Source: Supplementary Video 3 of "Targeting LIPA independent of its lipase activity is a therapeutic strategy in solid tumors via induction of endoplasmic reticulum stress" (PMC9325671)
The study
The authors test a small molecule, ERX-41, on triple-negative breast cancer cells and other cells, and use CRISPR–Cas9 knockout lines to ask which genes matter for how cells respond to it. One of these genes is LIPA, which encodes lysosomal acid lipase.

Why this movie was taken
It is live-cell imaging of the human triple-negative breast cancer line SUM-159, given vehicle or ERX-41 (1 µM in the matching figure). The text cites it for parental and LIPA-knockout cells. The frames shown carry no condition label, so which condition is on screen, and whether several clips play one after another with the clock restarting, is unsure. Grey is the transmitted-light view of the cells; green is SYTOX Green, a dye added before imaging to mark dead cells. Images were taken on a Lionheart FX automated microscope. The printed clock (top right) reads 0:00:00 in the first frame and 30:00:00 in the last, taken as hours. The scale bar (bottom right) appears to read 1000 µm.

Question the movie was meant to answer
Does the number of SYTOX Green-positive cells change over 30 h, and does this differ with treatment or LIPA genotype?

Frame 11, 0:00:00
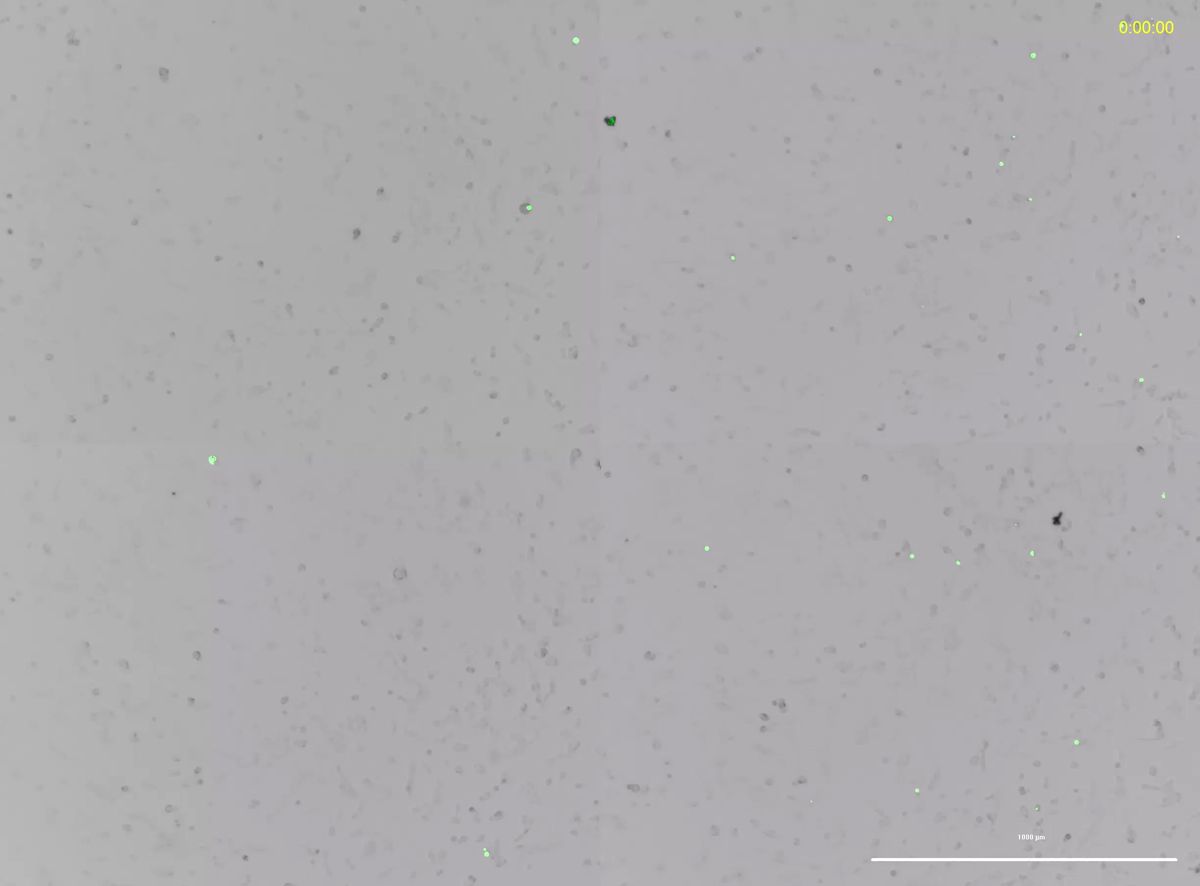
SUM-159 cells, an aggressive mesenchymal-like triple-negative breast cancer line, grow attached to the dish, where healthy cells spread, crawl and briefly round up to divide. The movie's opening title names this culture as wild-type cells given vehicle, so it is the untreated baseline for everything that follows. An intact plasma membrane keeps SYTOX Green out. Once the membrane ruptures, the dye binds nucleic acid and the nucleus lights up, so the signal reports late loss of membrane integrity whatever death pathway led there.

LIPA normally matures through the endoplasmic reticulum and works in lysosomes, where it hydrolyses cholesteryl esters and triglycerides. Comparing parental with knockout cells asks whether ERX-41 needs this protein to kill, either through its lipase activity or through some other role of the protein.

At time zero the population is overwhelmingly alive: at least several hundred cells, many of them faint and flat or elongated, exclude the dye, and only about two dozen scattered spots are SYTOX-positive. These few are probably cells lost during plating and handling, since no drug is present. Some dye-negative cells are rounded and dark; they could be in mitosis, incompletely attached or in early distress, and one frame cannot separate these. The pale, low-contrast view hides many flat cells, so density is hard to judge.

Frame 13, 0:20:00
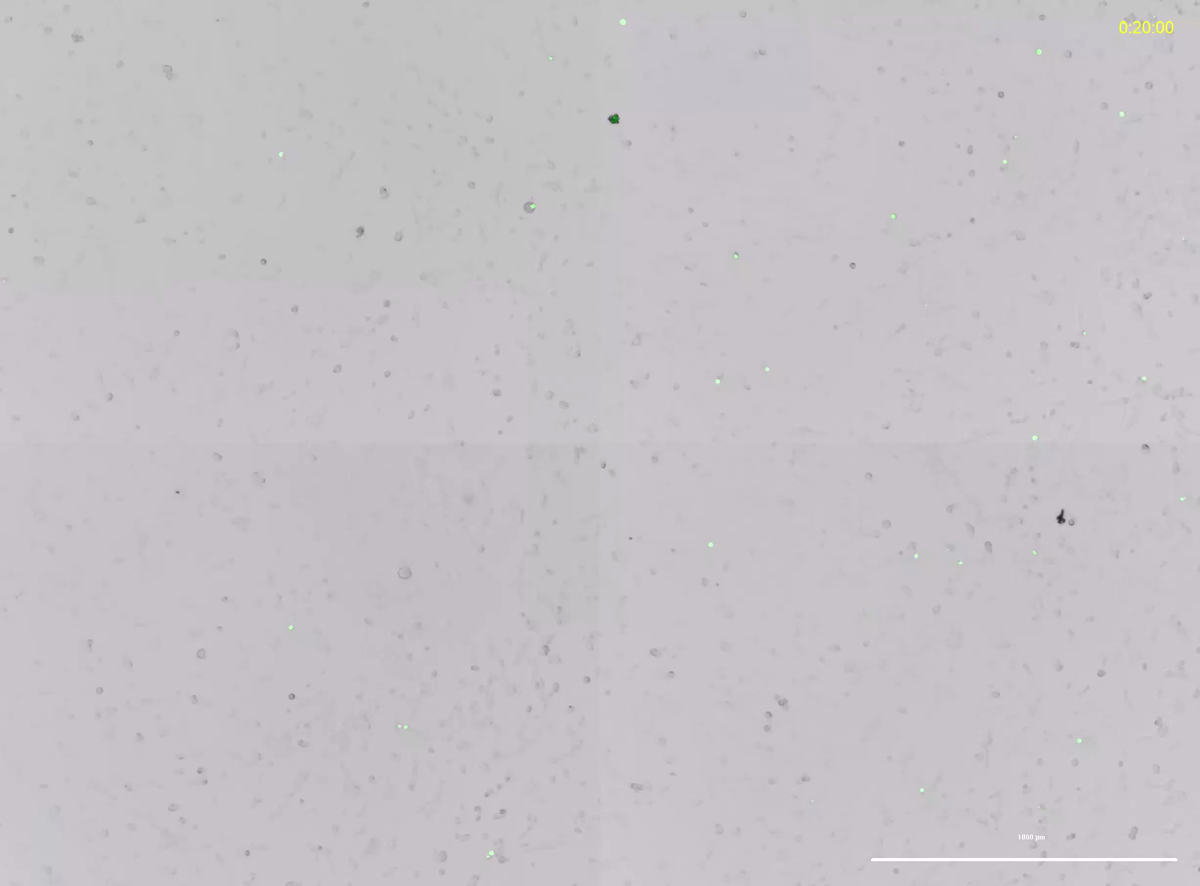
The culture is still essentially at its live baseline after 20 minutes, with no wave of membrane rupture. SYTOX-positive nuclei still number about two dozen among hundreds of cells that exclude the dye.

The spots turn over without clearly adding up. Many stay put, but a bright one in the left half has gone, while single spots and a close pair appear where no obvious rounded cell stood before. Dead cells attach poorly, so the likeliest reading is that loose corpses are drifting through the medium; a few fresh deaths among faint flat cells cannot be excluded.

Most flat cells and several rounded, dye-negative cells hold their places, so their membranes remain intact. A large ring-shaped body about 40 µm across also holds its place, but it is wider than most of these cells and could be a giant cell or debris. This quiet start under vehicle sets the handling background; a drug acting through organelle stress would probably also need longer to rupture cells, so an equally quiet start would say little about treatment.

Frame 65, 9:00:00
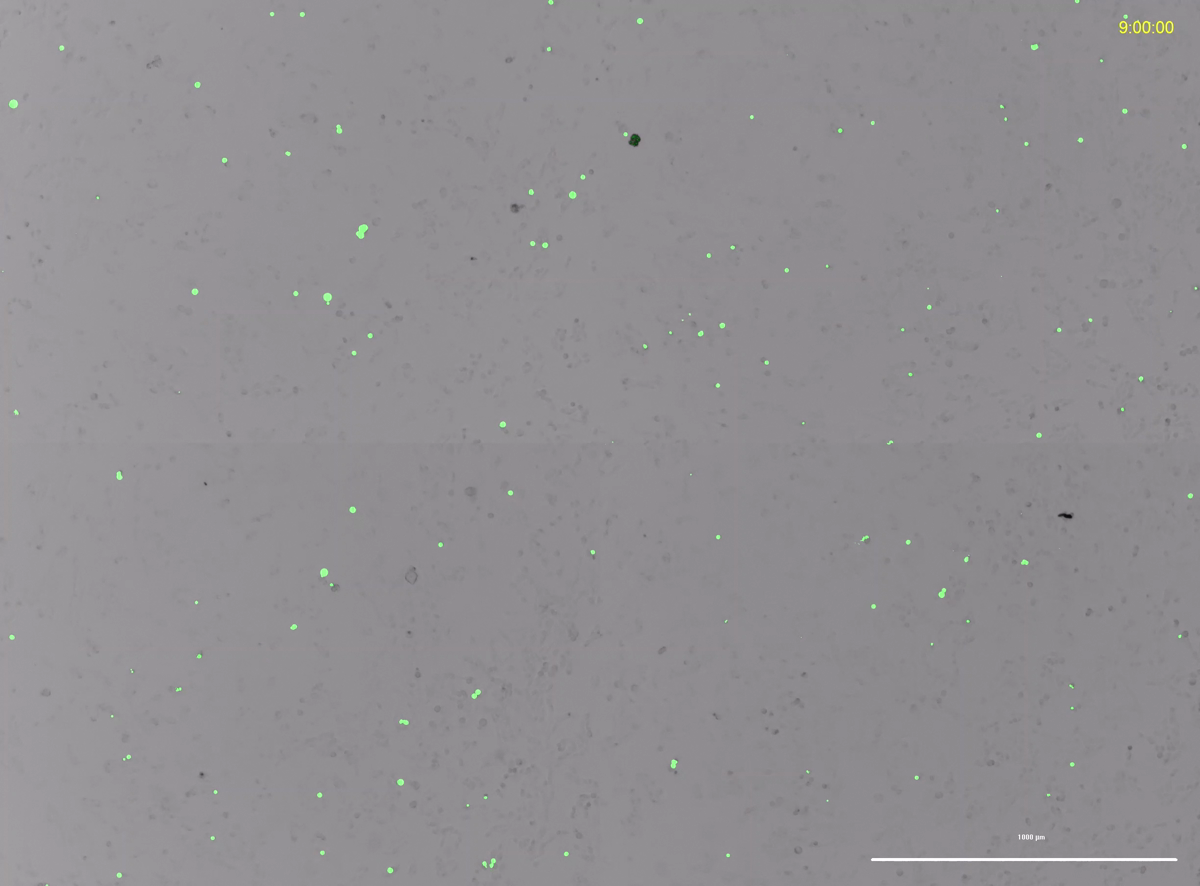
Cells are now losing membrane integrity one at a time across the whole vehicle-treated culture: SYTOX-positive spots have risen from about two dozen to roughly 115. The count reaches about 38 by 1:40, climbs fastest from then to about 5 h, at some 14 per hour, then rises at roughly 8 per hour. The darkening view may make faint nuclei easier to see, but cannot explain new bright spots that persist.

Some are clearly deaths in place. A dark rounded cell that excluded dye at 20 minutes shows a small signal by 3 h, is bright by 4:40, and stays lit, so at least this rounded cell was probably already failing. Other spots appear where no obvious rounded cell stood and may be settling corpses.

The scattered, staggered timing suggests each cell reaches its own failure point, rather than death spreading between neighbours. Hundreds of cells still exclude dye. With no drug present, this is background death, probably from plating, culture and imaging stress, and it is the rate that any drug effect must exceed.

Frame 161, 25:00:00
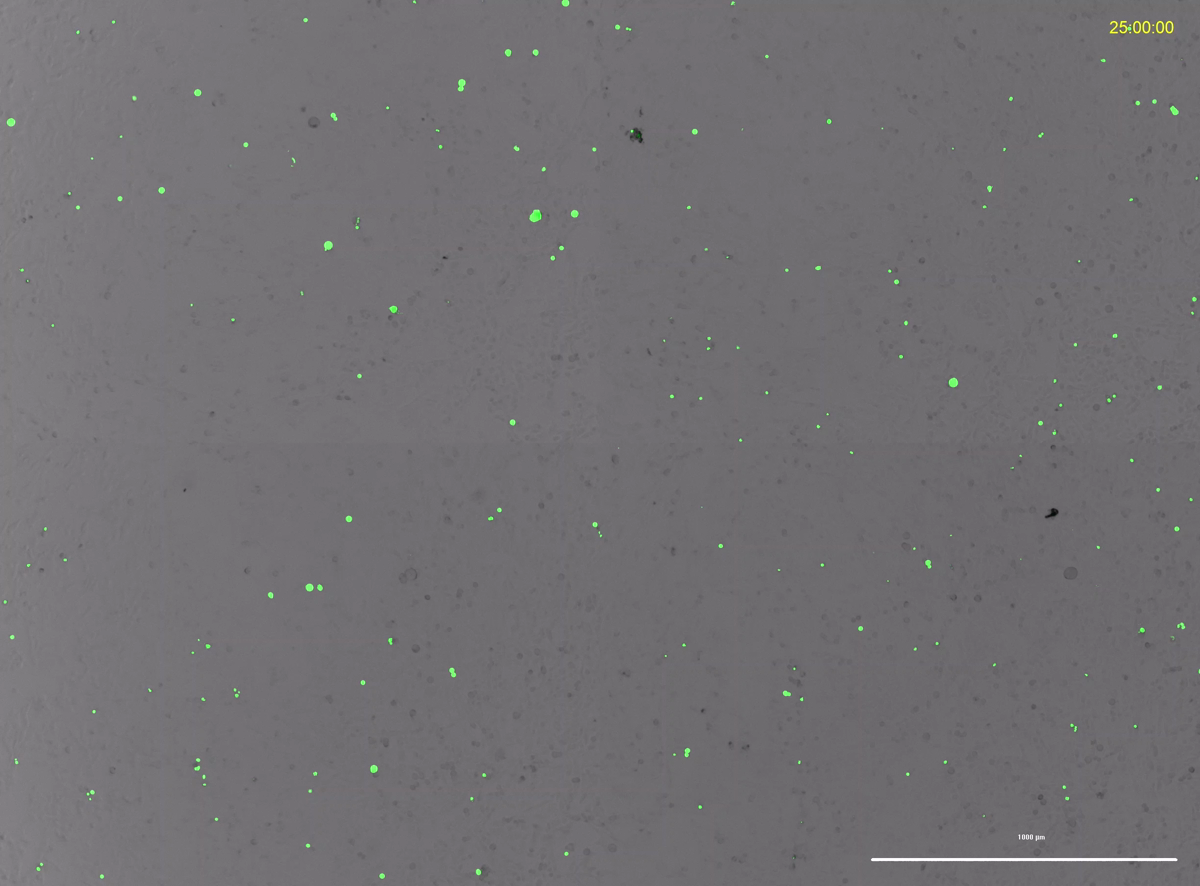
The vehicle-treated culture keeps losing cells singly, in two phases: SYTOX-positive spots creep from roughly 115 to 140 by 14 h, barely change until about 21 h, then pick up to about 180 by 25 h, with no mass membrane failure. A large dark rounded cell or small clump in the upper middle excludes dye until at least 11:40, is positive by 14:20 and then stays bright, so membranes are still rupturing late.

The signal also disappears: a bright cluster to its left shrinks between 17:00 and 22:20 to small fragments. Its dead cells probably detached or broke up and lost their DNA, so the count understates cumulative death and part of the plateau may be loss balancing gain. Drifting corpses blur it further.

Many flat and rounded cells still exclude dye at 25 h. Continued proliferation cannot be judged at this contrast and magnification. The slow, unsynchronised loss is the background turnover of these cells without drug; the late pick-up may reflect crowding or ageing medium, though that is a guess.

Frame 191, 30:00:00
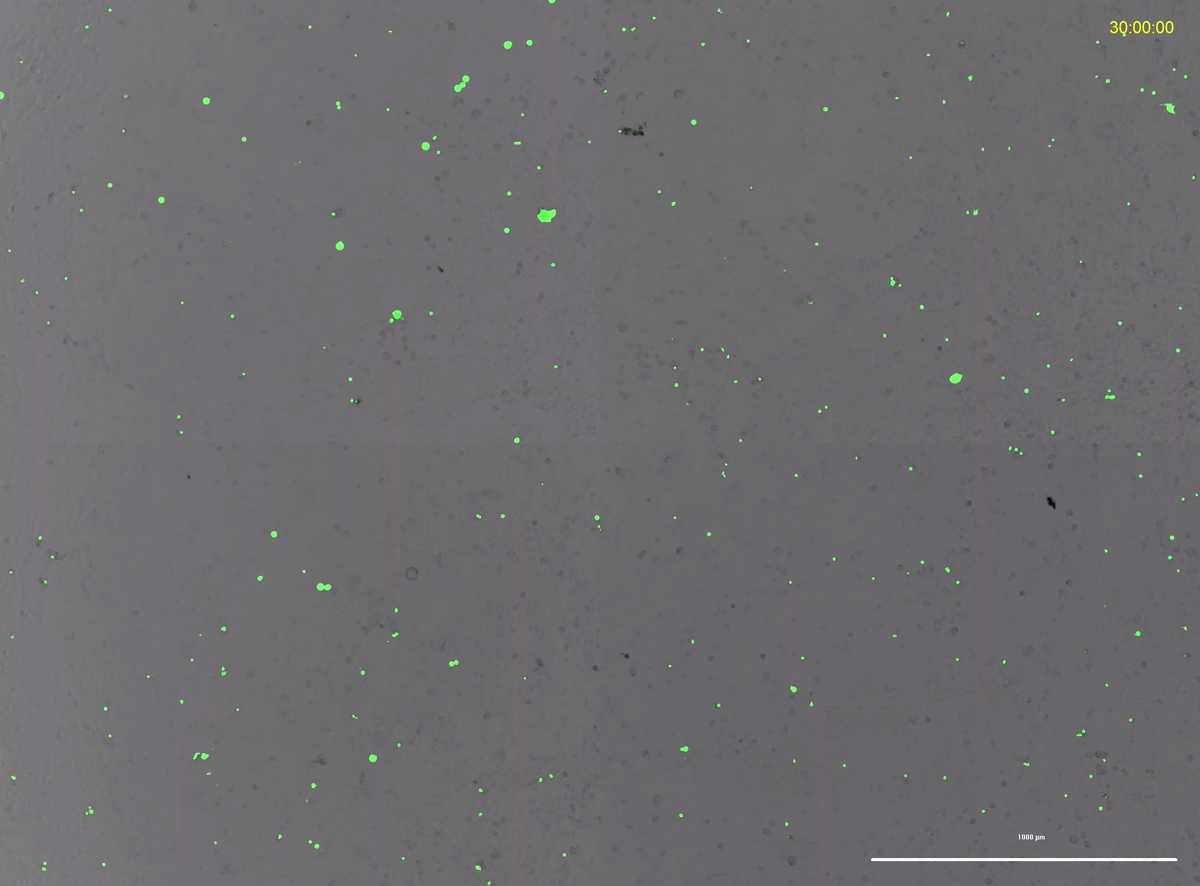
The vehicle-treated culture reaches 30 h still losing membrane integrity cell by cell, with no collective collapse. SYTOX-positive spots rise by nearly a third over these 5 hours, from about 180 to about 235, or some 11 per hour, so the pick-up that began near 21 h continues.

Some cells look newly permeable: small nuclei light up and stay lit among cells that had excluded dye. A larger spot appears in the upper left by 25:20 with no obvious rounded precursor, so it may be a settled corpse. The bright clump in the upper middle grows as its dead neighbour closes in and disappears, probably aggregation rather than fresh death. Another dead nucleus in the upper left is drawn out and dwindles to specks.

Many flat and rounded cells still exclude dye; near the upper-left corner a dense sheet of flat, elongated cells is visible, so the population is larger than the faint view suggests. Roughly 235 is therefore the wild-type background at 30 h without drug. Testing drug action and LIPA dependence needs the same cells with ERX-41, and knockout cells with and without it, ideally normalised to total cells.

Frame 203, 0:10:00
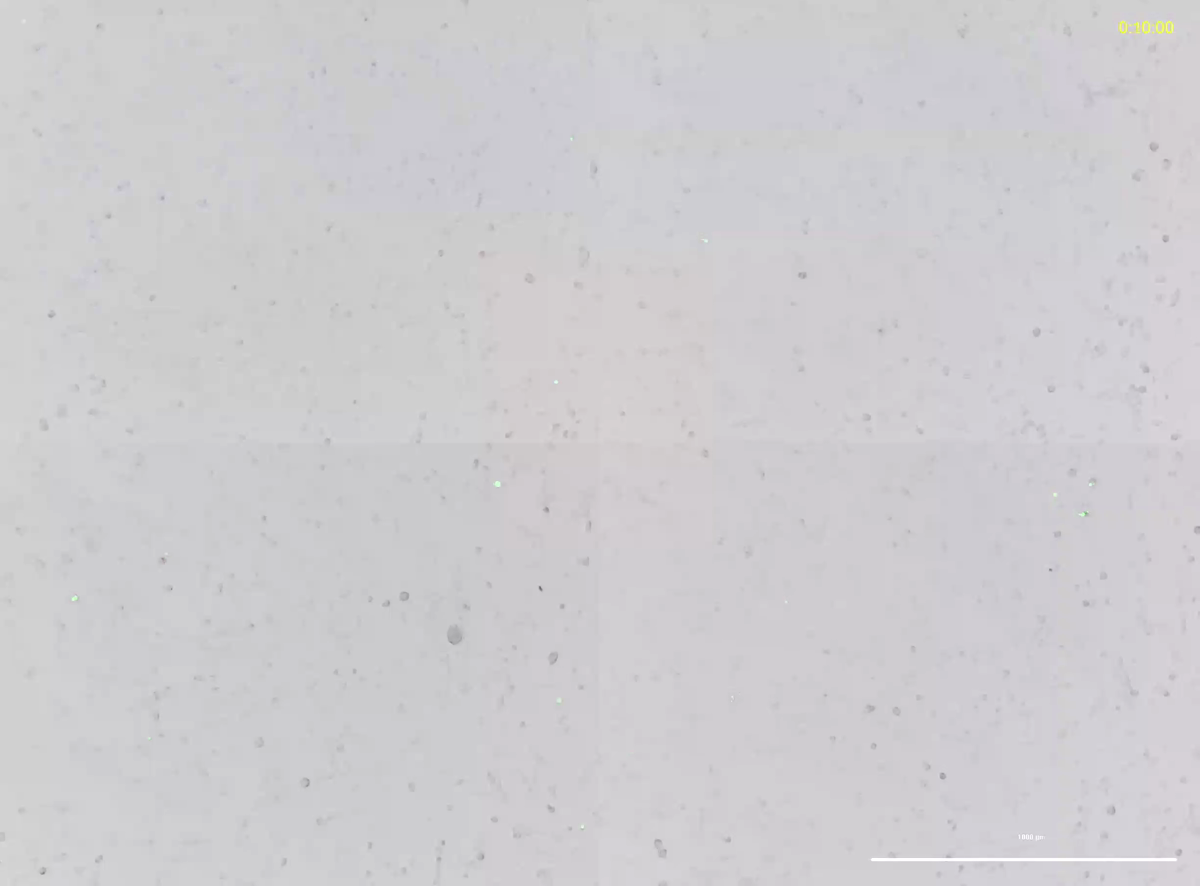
These are different cells: the movie now names them as wild-type SUM-159 treated with ERX-41, and the clock has restarted. The fall from about 235 SYTOX-positive spots to a handful is therefore a new baseline, not recovery. The 30 h death count belongs to the wild-type culture given vehicle, which now serves as the direct control.

At 10 minutes, hundreds of flat and rounded cells keep the dye out, so the drug has not caused immediate membrane rupture. One strikingly large round body, about 50 by 65 µm, also excludes dye; it is too large for an ordinary single cell and is probably a clump. The few positive nuclei are probably handling deaths, though the pale view may hide faint ones.

These wild-type cells should still make LIPA, so any LIPA-dependent killing is possible here. If ERX-41 acts by disturbing the endoplasmic reticulum, where LIPA matures, unresolved stress would probably take hours to rupture cells. A steeper, more complete rise than under vehicle would support drug-induced death, although the two cultures may differ in density.

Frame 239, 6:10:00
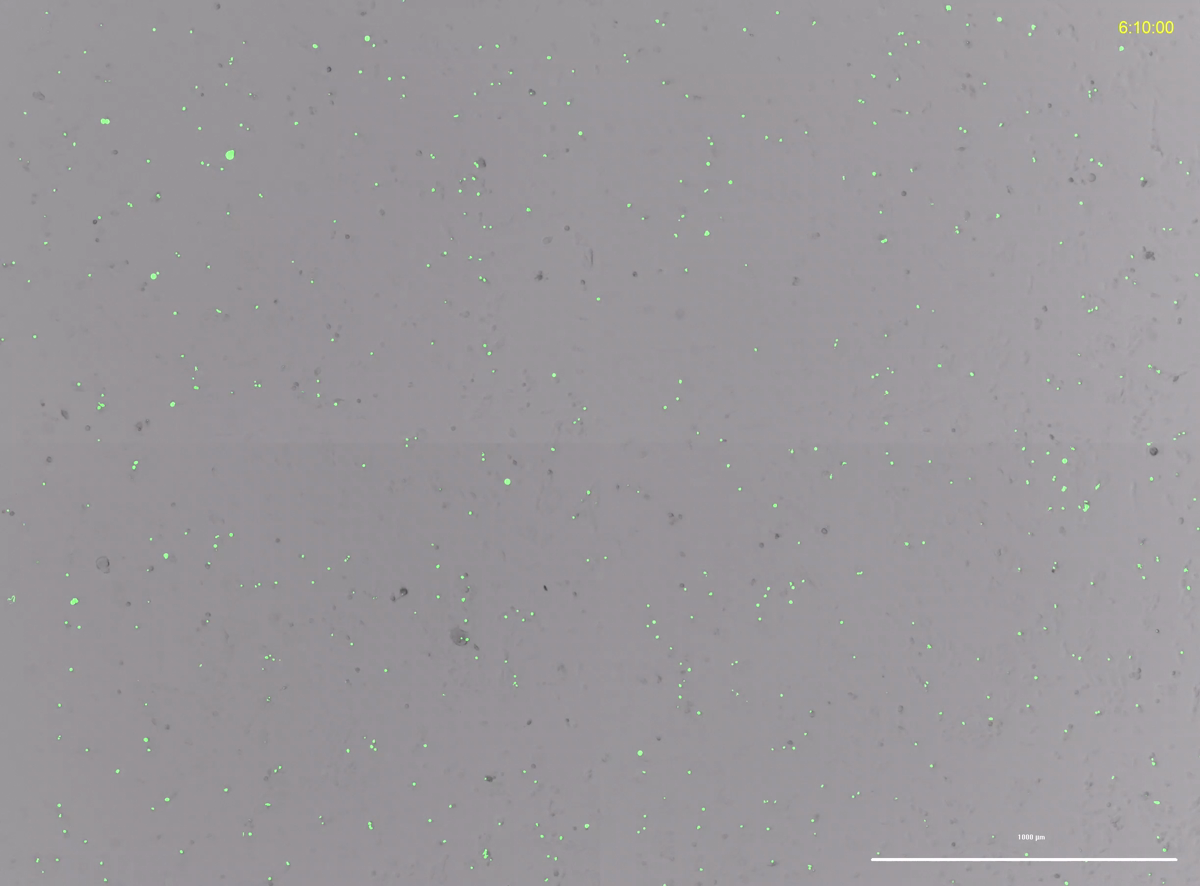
Wild-type SUM-159 cells exposed to ERX-41 are now losing membrane integrity across the whole culture, after a lag. SYTOX-positive nuclei number only about 30 at 3:10, reach roughly 120–140 by 4:10, about 340 by 5:10 and some 450–480 by 6:10, a pace near 160 per hour. The darkening view helps reveal faint nuclei, but nuclei lit at the end mostly switch on in place from no detectable signal, so this is real permeabilisation.

Deaths are spread almost at random beyond close neighbours rather than advancing from one focus, so cells seem to reach a shared failure point within a few hours of each other. That would fit a drug insult building inside each cell, probably unresolved endoplasmic reticulum stress, though SYTOX cannot identify the pathway. The large round body now carries two separate positive nuclei, so it is a clump of cells beginning to fail. Some flat and rounded cells still exclude dye.

The vehicle-treated wild-type culture had only about 95 positives near 6 h, so most of this rise is probably drug-induced. LIPA dependence still needs treated knockout cells.

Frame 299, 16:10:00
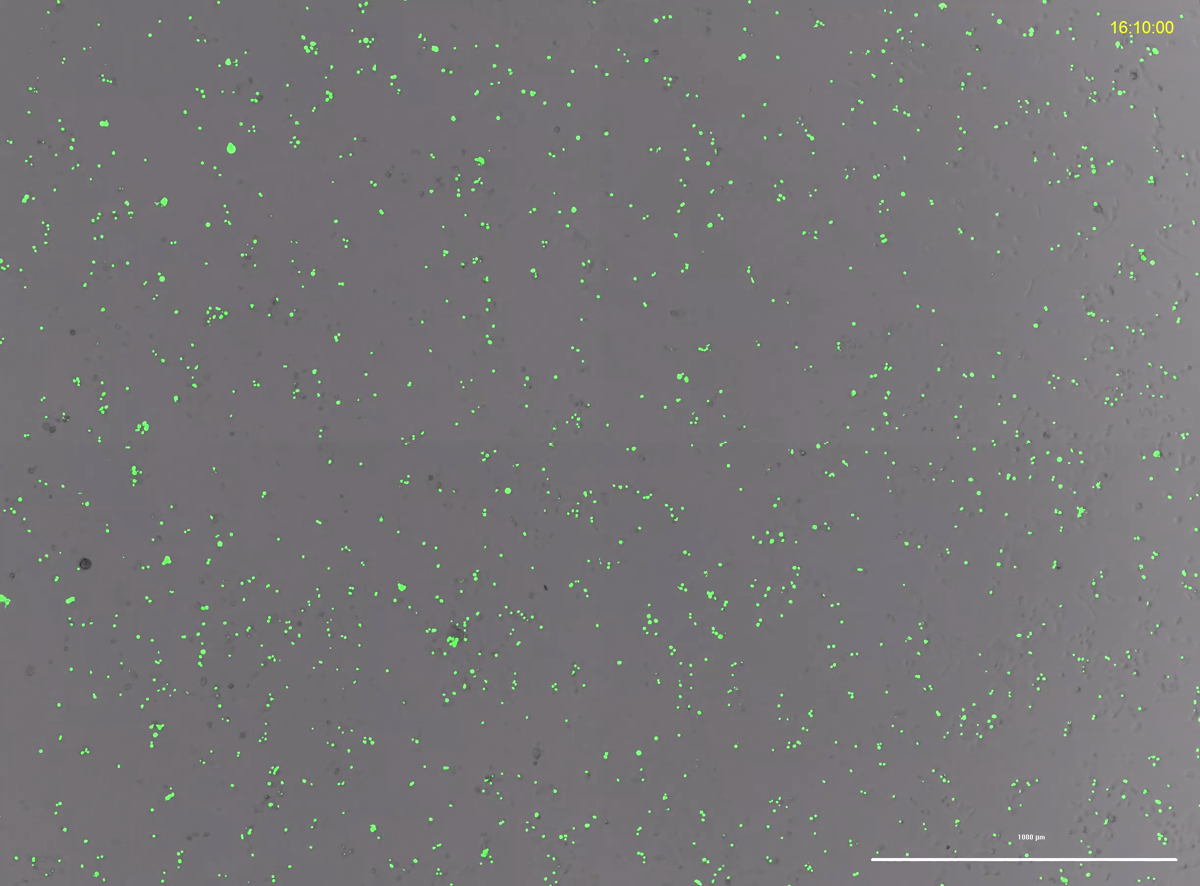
Wild-type SUM-159 cells under ERX-41 continue to lose membrane integrity throughout the culture, now at a steadier, slower pace. SYTOX-positive spots rise about two-and-a-half-fold over these 10 hours, to 1,200 or more, some 70–85 per hour, whereas the earlier surge ran at about 160 per hour. Probably the most sensitive cells ruptured first, leaving others that cope longer with the stress.

Several deaths occur in place. A dark rounded cell near the right edge takes up dye by 7:50, and a dark clump above it shows a first small signal at about the same time and is clearly positive by 9:50. The unusually large round body contains four or so separate lit nuclei by 7:50 and gains more, becoming a bright, irregular mass by 12:50, so it is a clump whose cells rupture one after another. Most dead nuclei stay lit, so this is accumulation rather than drift.

A large dark round body at the far left still excludes dye, as do flat cells toward the right, so killing is incomplete. The count is eight- to ninefold above vehicle-treated wild-type cells at this time (about 140), making drug-induced death very likely; LIPA's role remains untested here.

